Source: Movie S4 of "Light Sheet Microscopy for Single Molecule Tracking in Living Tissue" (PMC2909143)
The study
The authors build a fluorescence microscope that lights the sample from the side with a thin laser sheet (about 3 µm thick) and records with a fast, sensitive camera. They use it to film fluorescently labelled molecules in solution and inside living salivary glands dissected from larvae of the midge Chironomus tentans.

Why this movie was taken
Dextran (500 kDa, Stokes radius 26.5 nm) serves as an inert tracer, for comparison with native messenger RNA-protein particles of similar size. Dextran carrying a far-red ATTO647 dye was microinjected into the nucleus of a salivary gland cell and imaged immediately. Single greyscale channel, one panel; brightness reports dye fluorescence, excited at 638 nm. 40x, NA 1.2 water immersion objective, room temperature. 20 ms exposure, 49.46 frames per second; 200 frames, so about 4 s if no frames were dropped. Played at 30 frames per second. Field of view 19.2 x 19.2 µm (150 nm per pixel). No clock or scale bar is printed.

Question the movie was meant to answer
Can the labelled tracer be followed inside the nucleus of living tissue, and if so, how does it behave over time?

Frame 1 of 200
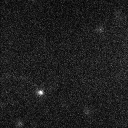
The nucleus of a Chironomus salivary gland cell is a very large compartment in which thick polytene chromosomes lie in a wide, fluid nucleoplasm. Genes on the chromosomes, notably the Balbiani rings, release messenger RNA packaged with protein into particles about 50 nm across, and other work shows that these reach the nuclear pores by diffusion rather than by motor transport. The injected dextran is about as large (53 nm hydrodynamic diameter) but should lack specific binding partners, so its motion probes what the nucleoplasm alone does to such a particle: its viscosity, crowding and obstacles. In water it would diffuse at roughly 8 µm²/s, covering nearly a micrometre in the plane per exposure; slower motion would point to resistance from the nucleoplasm, and lasting arrest to trapping or sticking.

At the start, the tracer is sparse enough to resolve as separate particles. One compact, bright dextran signal stands out, with about three fainter, broader ones, probably because these lie farther from the focal plane, moved during the exposure or carry fewer dyes; the brightest could also be an aggregate. Chromosomes and nuclear envelope are unlabelled, so the particles cannot be placed relative to them, and one frame cannot show which are mobile.

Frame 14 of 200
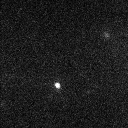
The brightest dextran particle is diffusing freely through the nucleoplasm, so it is not stuck. Over about 0.26 s it moves roughly 1 µm one way, turns back across its earlier level while drifting sideways, lingers, then reverses again, ending some 2.8 µm away. Its steps over 40 ms range from under 0.5 to about 1.6 µm, giving a crude diffusion coefficient near 6 µm²/s. That is close to the value in water, though too few steps to rule out mild slowing, and it argues against a large aggregate.

The particle also moves in depth: it fades to a broad blur midway, then returns bright and compact, so it probably left focus and came back, since bleaching would not reverse. Its stretched image at one point fits motion during the exposure.

A fainter particle wanders separately with a net shift near 1.3 µm, so shared flow from the injection is unlikely. Others near the lower edge come and go, probably by crossing the sheet or the field edge.

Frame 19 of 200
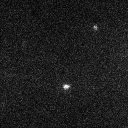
Both tracked dextran particles keep diffusing, but the brightest moves unevenly. Over four 20 ms intervals it takes short steps of about 0.1–0.4 µm, then jumps about 1 µm in the last, so any slowing was brief. Such a lull can arise by chance in Brownian motion; a passing encounter with chromatin or a crowded pocket is possible, but one lull cannot show it. The particle's image stretches along its travel direction around the jump, consistent with movement during the exposure.

The fainter particle goes the opposite way, some 2 µm net in 0.1 s, further weakening the case for uniform flow. It sharpens and brightens at the end, so it probably moved toward focus. Its mostly one-way path is too short to imply directed transport.

The two tracks together give roughly 3–5 µm²/s, allowing for blur. Beside the earlier value near 6, this suggests mild resistance from the nucleoplasm at most. A third particle appears briefly at the lower field edge, then disappears.

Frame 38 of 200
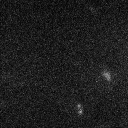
The brightest dextran particle has probably bleached. It stays compact and fully bright for another 40 ms, then is gone within a single 20 ms step, leaving no broad remnant nearby. At about 5 µm²/s a particle typically shifts only some 0.45 µm in depth in that time, so leaving a 3 µm sheet from sharp focus is unlikely, though dye blinking or a rare large jump remains possible. The fainter particle behaves differently: it blurs and dims over about 0.12 s while moving roughly 2 µm, which fits a gradual exit in depth.

For a while little remains in the lit slice of nucleoplasm except one dextran near the lower field edge, which alternates between broad and sharp before fading. Others then appear. One sharpens as it moves, and its image becomes a double spot about 1.6 µm away in 60 ms; this is either one particle shifting during the exposure or two close neighbours. A broad, irregular signal some 6 µm from it is brightening, so it is probably a particle moving toward focus. None can be matched to the lost bright particle.

No bright signal persists at a fixed site, so lasting trapping is still not seen.

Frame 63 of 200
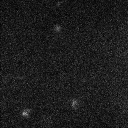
One dextran particle can now be followed in the lower nucleoplasm while others pass through. The double signal from the previous note stays visible, apparently as one object, for 0.5 s. It wanders over roughly 1.8 by 2.8 µm, ending about 0.2 µm from its start over one 80 ms interval, after an excursion of about 1 µm, then moving almost 2 µm over the next. Its steps fit 5–7 µm²/s, and free diffusion even at 4–5 µm²/s would quite often stay within such an area by chance, so loose corralling by chromatin is not needed; an unnoticed exchange of particles is also possible. It is not bound, since it keeps moving. Two independent dextrans should have drifted apart, so one particle smeared by motion, or a joined pair, now fits better.

An upper particle roams more widely, with one sideways jump of about 1.5 µm in 20 ms as it sharpens; that could be a large random step or a swap. Another at the lower left gathers from a faint blur into a compact spot and then varies in focus, with steps of up to about 1.2 µm per 20 ms, probably crossing the focal plane. Tracks this short differ widely by chance, so they do not establish distinct nucleoplasmic environments.

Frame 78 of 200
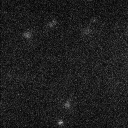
The dextran keeps exchanging through the lit slice of nucleoplasm. After dropping to a few dim particles midway, the count climbs to about six, most of them faint or broad. For so few particles this is within chance, although spread from the injection site could contribute.

The particle in the lower centre first brightens, then travels about 2 µm out of its patch within 80 ms while blurring almost to nothing. A broad signal next appears back toward the patch, stays faint, and sharpens at the end about 1 µm from where the particle began. It probably swung through focus and returned, but a swap during the fade cannot be excluded. The excursion weakens the case for corralling, since the particle was free to leave; its apparent return is no more than a random walk can do.

The lower-left particle is still compact and bright when it reaches the lower field edge, so it probably leaves sideways rather than in depth. A compact particle that appears along that edge soon afterwards lies some 4 µm away, too far to be an obvious continuation; its steps fit about 5–6 µm²/s. Nothing is arrested.

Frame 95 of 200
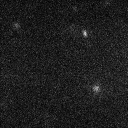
The dextran is still diffusing, but these tracks look slower than most earlier ones. Those easiest to follow give roughly 3–4 µm²/s over about 0.3 s, against 5 or more in the preceding stretches. Taken alone, and against about 8 in water, this would suggest a two- to threefold drag from a viscous, crowded nucleoplasm. The spread between short stretches is large, however, and favouring particles that stay visible biases the value low, so a chance run of small steps is as likely.

The lingering particle stays within about 0.6 µm for the first 80 ms, then drifts off, ending about 1.4 µm away before it is lost. That spread matches its own small steps, so diffusion explains it without a corral.

A bright particle has appeared in the lower right, more than 5 µm away. It gathers from a faint, broad disc within about 40 ms while the lingering particle is still visible, so it is a different dextran entering from depth. In the upper right, a signal blurs away and one returns faintly within 40 ms, then sharpens, perhaps one particle re-entering focus. None is permanently arrested.

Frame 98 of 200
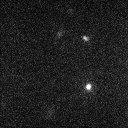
The dextran keeps diffusing in three dimensions, most clearly in the particle that entered the lower right. This particle first dims and spreads, then becomes compact and very bright within about 40 ms. A dextran cannot gain dyes, so it probably swung back into the focal plane; at 3–6 µm²/s the typical depth change is 0.5–0.7 µm in that time. Sideways, nearly all its 1.2 µm net shift comes in one 20 ms interval, between steps of 0.2–0.4 µm, an unevenness Brownian motion readily gives.

The upper-right particle moves only about 0.7 µm in 60 ms, roughly 3 µm²/s, but its image is stretched over about 1 µm at one point, so it is mobile even while its centre hardly shifts. A fainter neighbour drifts some 2 µm. The three give roughly 6 µm²/s together, but with only nine steps and a blurred third particle, this neither overturns the earlier value near 3 nor confirms a strong drag.

The upper-left particle fades while a broad, defocused one appears lower left, so exchange through the slice continues.

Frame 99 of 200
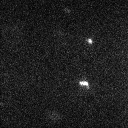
The bright lower-right dextran particle has apparently drawn part of its own random walk within a single exposure. Compact one frame ago, it is now a kinked streak: a faint tail near its previous position leads to a brighter, lumpy band running sideways, about 1.3–1.6 µm end to end. The dim tail suggests a quick departure and the bright lumps longer stays, though uneven focus could add to this. The bend fits repeated solvent collisions better than steady flow. A second dextran arriving alongside is possible, but the link to the old position favours one particle that stayed near focus.

The upper-right particle sharpens and shifts about 0.8 µm roughly the opposite way, again arguing against shared flow. Both centres move about 0.8 µm in 20 ms, above the 0.5 µm typical at 3 µm²/s, but two steps cannot settle the drag. The faint neighbour nearly vanishes, probably leaving focus.

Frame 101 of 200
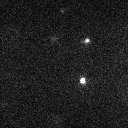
The bright dextran particle has slowed by chance after its wide excursion, and its streak collapses into one compact spot within a single 20 ms step. Two separate dextrans should have stayed resolvable unless one left focus at once, so this strengthens the reading of a single particle smeared by its own motion. Its centre then lies within the former streak, only about 0.1 µm from the streak's midpoint, and next moves about 0.4 µm. A brief chromatin contact is possible, but two short steps do not show it; the particle is not arrested.

The upper-right particle first shifts about 0.25 µm, then about 0.7 µm back, as expected for a random walk. With the faint top particle, which steps 0.3–0.4 µm, this gives about 2 µm²/s, or 3 after allowing for averaging within each exposure. That again favours moderate nucleoplasmic drag, though only six steps contribute. The faint neighbour reappears some 1.4 µm away, perhaps the same particle returning towards focus, while the broad lower-left one fades.

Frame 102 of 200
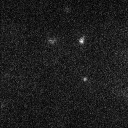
The bright lower dextran particle has probably lost part of its fluorescence rather than moved away in depth. Its signal falls sharply in one 20 ms step while its image stays compact and shifts only about 0.4 µm, whereas earlier departures from focus looked broad. Photobleaching fits, either of some of its dyes or of all of them partway through the exposure; dye blinking, or a dimmer dextran replacing it, remains possible. Its short lateral step again leaves chance slowing and a brief contact indistinguishable.

The upper-right particle moves about 0.8 µm the opposite way, with a smeared, lumpy image that fits motion during the exposure. Its faint neighbour brightens, probably nearing focus, while the top one shifts about 0.7 µm and fades. These unrelated directions still argue against flow. The four steps give roughly 5 µm²/s before any blur correction, above the 2–3 of the last interval, but so few steps leave the nucleoplasmic drag unresolved.

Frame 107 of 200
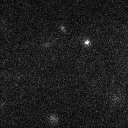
The bright lower dextran particle has probably photobleached completely. It was dimmer but still compact one frame earlier, and it is gone 20 ms later with no blurred remnant nearby. At 3–6 µm²/s a particle typically shifts only about 0.35–0.5 µm in depth in that time, so leaving the 3 µm sheet so abruptly from sharp focus is unlikely. The earlier dim spot therefore fits bleaching partway through an exposure, though dye blinking remains possible.

The other dextrans keep diffusing. The upper-right one jumps about 0.9 µm, looks lumpy and dimmer, then turns back and becomes compact and bright, probably by returning to focus. Its steps give roughly 3 µm²/s, and those of its fading left neighbour about 2–3. The faint top particle travels nearly 3 µm in 0.1 s, near 9, but its weak image makes this uncertain. Such scatter is expected of short random walks, so it does not show distinct nucleoplasmic environments. Broad signals at the right and lower edges probably mark new particles lying out of focus.

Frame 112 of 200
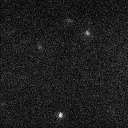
The dextran keeps exchanging through the lit slice of nucleoplasm, and one particle now visibly enters it. The broad signal at the lower edge first dims and spreads, then gathers into a compact, bright spot over about 60 ms. This supports the earlier guess that it was a particle out of focus, which has now diffused into the focal plane. The right-hand broad signal never sharpens and fades as it moves.

The upper-right particle dims over the interval, from slight defocus or loss of some dyes. Its steps run from about 0.2 to 0.8 µm per 20 ms. Pooled with the lower and top particles, this gives roughly 3 µm²/s, or about 4 after allowing for averaging within each exposure, again suggesting around twofold nucleoplasmic drag.

These three end 1.2–1.5 µm away toward broadly the same side. The right-hand signal goes the opposite way, so uniform flow remains unlikely. The faint left neighbour disappears and a signal returns about 1 µm away, perhaps the same particle re-entering focus. No particle is arrested.

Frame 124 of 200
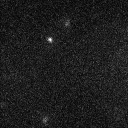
The dextran keeps diffusing in three dimensions, and the formerly faint left particle now shows how much focus governs its brightness. It alternates between broad and moderately sharp for most of the interval, then becomes compact and very bright within 40 ms while shifting only about 0.4 µm sideways. It probably moved into the focal plane, so its earlier faintness need not mean few dyes; an unnoticed swap is possible.

The lower particle dims as it travels about 2 µm in 0.16 s, then sharpens again. The two longest tracks give about 5–6 µm²/s after allowing for averaging within each exposure, which suggests less than twofold nucleoplasmic drag. They end displaced in broadly opposite directions, so the shared drift in the previous note was probably chance.

The upper two particles come within about 1 µm, briefly merge, then separate. Their identities are lost there, and a faint right-hand signal fades out. Nothing indicates that they interact, and no particle is arrested.

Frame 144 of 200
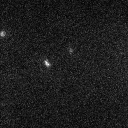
The dextran is still diffusing in three dimensions, and the left particle shows that its dimming is reversible. Within 60 ms it turns from a bright spot into a broad blur, then sharpens and blurs again more than once before a bright spot stands there at the end. Repeated recovery fits travel across the focal plane rather than bleaching. Midway its image splits into two overlapping broad signals, so another dextran had come alongside, and the final bright particle may be either of them. Its final two-lobed image lies roughly along its latest travel, as expected for movement during the exposure.

If it is the same particle, it ends 3.6 µm from its start after 0.4 s. The upper one takes steps of up to about 1.9 µm per 60–80 ms but is only about 0.7 µm from its start when last seen, so shared flow remains unlikely. Pooled, the tracks give about 4–5 µm²/s after allowing for averaging within each exposure, or more for the upper one. This is compatible with up to about twofold nucleoplasmic drag, but possible identity swaps make it insecure.

The lower particle fades out of focus. A bright one appears briefly in the lower right corner and probably leaves over the field edge; another enters later at the left edge. No particle is arrested.

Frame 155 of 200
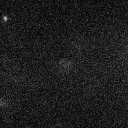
The central dextran particle diffuses out of focus, and its gradual spreading distinguishes this from the abrupt loss earlier attributed to bleaching. Its compact image widens step by step over about 0.2 s into a dim disc roughly 2 µm across, while it wanders to a net 2.6 µm. Losing dyes would dim it without widening it, though some bleaching could add to the fade.

Its upper neighbour shifts only 0.2–0.3 µm at first, yet its image is once stretched over about 1.3 µm, so it is mobile; it then fades almost completely, probably also leaving focus. Together these two tracks, well separated and easy to follow, give roughly 3–4 µm²/s before blur correction, again favouring about twofold nucleoplasmic drag over the less secure value near 6.

The left-edge particle vanishes, and a sharp one later appears 2.3 µm away, near enough to be the same dextran re-entering. Near the lower left, signals 2.8 µm apart within 40 ms are probably different particles. None is arrested.

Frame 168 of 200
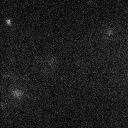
The dextran keeps diffusing in all three dimensions, and the central particle now supports the earlier view that defocus, not bleaching, had dimmed it. Its broad disc gathers into a very bright, compact spot within 40 ms, near the same position, then spreads and fades again over about 0.2 s. It probably swung through the focal plane and out again, so its previous exit was temporary; replacement by another particle at that spot is less likely.

The upper-left particle stays mostly sharp, taking steps of 0.2–1 µm per 40–60 ms but ending only about 0.7 µm from its start. Both tracks give about 3 µm²/s, or 3.5–5 after blur correction, compatible with up to around twofold nucleoplasmic drag. A particle newly visible in the lower left is slower: it ends only 0.9 µm away after 0.2 s, near 1.4 µm²/s, or 2 after blur correction. A crowded pocket or transient contact is possible, but random walks at about 5 µm²/s also contain runs of small steps like this. It shifts throughout, so arrest is still not seen.

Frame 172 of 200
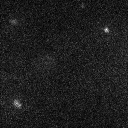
The lower-left dextran particle was probably not held by a crowded pocket. It now travels about 1.5 µm in 80 ms, in steps of 0.35–0.6 µm (near 3 µm²/s), so its earlier slowness looks like chance, although release from a brief contact cannot be excluded. Its broad image gathers into a compact spot as it diffuses into focus, then becomes lumpy and elongated along its latest travel, as expected for movement during the exposure.

The upper-right particle steps about 1.1 µm, then appears as two lobes 1 µm apart that merge within 20 ms into one spot, which brightens. One dextran smeared by its own motion fits this better than two. The upper-left particle meanwhile blurs and fades, probably leaving focus, and the central one remains a faint disc.

The three clear tracks head different ways, against shared flow. Pooled, they give about 3.5 µm²/s, or 4–5 after blur correction, consistent with up to twofold nucleoplasmic drag.

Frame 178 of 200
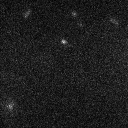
The dextran keeps entering and leaving the lit slice of nucleoplasm, and a particle newly visible near the centre does so with almost no sideways motion. It gathers from a dim disc into a bright, compact spot over 60 ms, shifting under about 0.15 µm in the last 40 ms. A brief contact could slow it, but sharpening implies movement in depth, so it is probably not bound; chance alignment is simpler.

The lower-left particle turns abruptly from sharp to dim and broad within 20 ms, then partly recovers, favouring defocus over bleaching. Such speed makes the earlier attribution of an abrupt loss to bleaching somewhat less secure, though no blur was seen then.

The upper-left particle did not leave focus, as suggested before: it sharpens, then streaks along its path. It and the lower-left particle move in roughly opposite directions, against shared flow. With the top particle, they give roughly 4 µm²/s, or about 5 after blur correction, suggesting less than twofold drag.

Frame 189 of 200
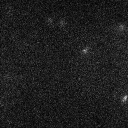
The dextran particles keep diffusing, and the central one wanders farthest. From a sharp spot it smears sideways, and a broad, dim signal then lies almost 2 µm farther on; the streak points toward the new position, so one particle making an unusually large random excursion fits, although a swap cannot be excluded. It dims unevenly almost to nothing by about 0.14 s, then turns compact again within 80 ms, so it probably left focus and returned; dye loss would not reverse. Its track gives roughly 12 µm²/s, above the value expected in water, but one short track with a single very large step should not be read as unhindered motion.

The right-hand, lower-left and newly arrived lower-right particles are easier to follow. Pooled, they give about 4 µm²/s before blur correction and about 5 after it, suggesting well under twofold nucleoplasmic drag. The right-hand particle pauses within about 0.1 µm for 20 ms, then moves on, so it is not bound.

The lower-left particle brightens again, supporting defocus over bleaching, and is last seen cut by the field edge, where it probably exits sideways. The central particle drifts the opposite way, against shared flow. The top signal becomes two faint spots 1.8 µm apart, probably separate dextrans.

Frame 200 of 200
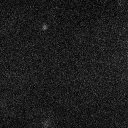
The dextran is still diffusing, but turnover leaves only one clear particle and one broad signal in the lit nucleoplasm. The particle right of centre moves about 2.3 µm in 80 ms, stretches along its path, then fades, probably leaving focus. Both particles at the right edge vanish within 80 ms, by leaving sideways or in depth. A broad signal gradually emerges at the lower edge. Earlier sparse spells refilled, so bleaching need not explain the low count.

The two faint upper spots draw about 2.4 µm apart, supporting separate dextrans. The left one stays visible for 0.22 s, ending 1.3 µm away; its steps give only 1.3–1.6 µm²/s. Chance, crowding or brief contacts could slow it, but its elongated image midway and continued shifts argue against binding.

Overall, the tracer can be followed only in short stretches. The movie favours Brownian motion with modest nucleoplasmic drag, without lasting arrest or shared flow, though tracks this brief cannot exclude short-lived contacts.

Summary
In the gland-cell nucleus, thermal collisions drive the inert dextran through the nucleoplasm while viscosity, crowding and chromatin can resist it. Particles stay visible only while they remain in the thin lit slice and keep working dyes. At the start a few particles are resolved, and by 0.26 s the brightest has wandered more than 2.5 µm with reversals, so it is not stuck. At 0.42 s it vanishes from sharp focus within one 20 ms step, probably by bleaching, and others replace it. One particle can apparently be followed from about 0.7 to 1.9 s, though a swap is possible; it roams over roughly 4 by 4 µm, so it is not confined. At 1.98 s another smears along its path within one exposure. That particle dims while still compact at 2.04 s and is gone by 2.06 s, probably through bleaching. From 2.2 to 3.8 s several particles blur, fade and sharpen again, as expected for diffusion in depth. At 4.0 s only one clear particle and one broad signal remain. Pooled over the whole movie, the motion gives about 5 µm²/s, against about 8 in water. Dextran in buffer, filmed by the same group and analysed in the same way, gives about 5–8. The nucleoplasm therefore adds little drag, at most about one and a half- to twofold.

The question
The movie answers this largely. It shows clearly that single dextran particles can be detected and followed in the nucleus of living tissue, from a few frames to about 0.7 s, before they leave focus, leave the field or probably bleach. Frames 1–22 show mobile particles and a first abrupt loss, 98–107 show smearing and a second, and 144–168 show defocus and return. Mean displacement is zero within error and particles seen together move independently, which argues against shared flow. No particle is lastingly arrested, so Brownian motion with slight drag fits best. Identities were sometimes uncertain, and favouring visible particles biases the value low. The movie cannot separate one mobility class from several, exclude brief contacts, or by itself supply the comparison with native messenger RNA-protein particles.

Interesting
1. Drag is small for a particle about 53 nm across, so open nucleoplasm itself hardly hinders cargo of this size. Balbiani ring messenger RNA particles of similar size move more slowly in the same kind of nucleus, with nucleoplasmic components of about 0.3–1.7 µm²/s, attributed to transient interactions (PMC4333372). If so, what slows the native particles is probably binding rather than viscosity. I am moderately sure. Tracking dextran and messenger RNA particles together in two colours in the same nucleus would test it.

2. Some particles slow or linger (the lower-left one in frames 158–168, and the upper-left one in frames 189–200, near 1.3–2 µm²/s). This could reflect crowded pockets or brief chromatin contacts, but simulated Brownian tracks at 5 µm²/s contain equally slow spells, so my confidence is low. Fast three-dimensional tracking with labelled DNA would show whether slow spells recur near chromatin.

3. Particles appear at the centre and near several edges, so no large barrier to dextran is evident. The slice may lie mainly between chromosomes, but the sampling is too sparse to be sure. Mapping many more tracks over a chromosome stain would reveal any excluded regions.

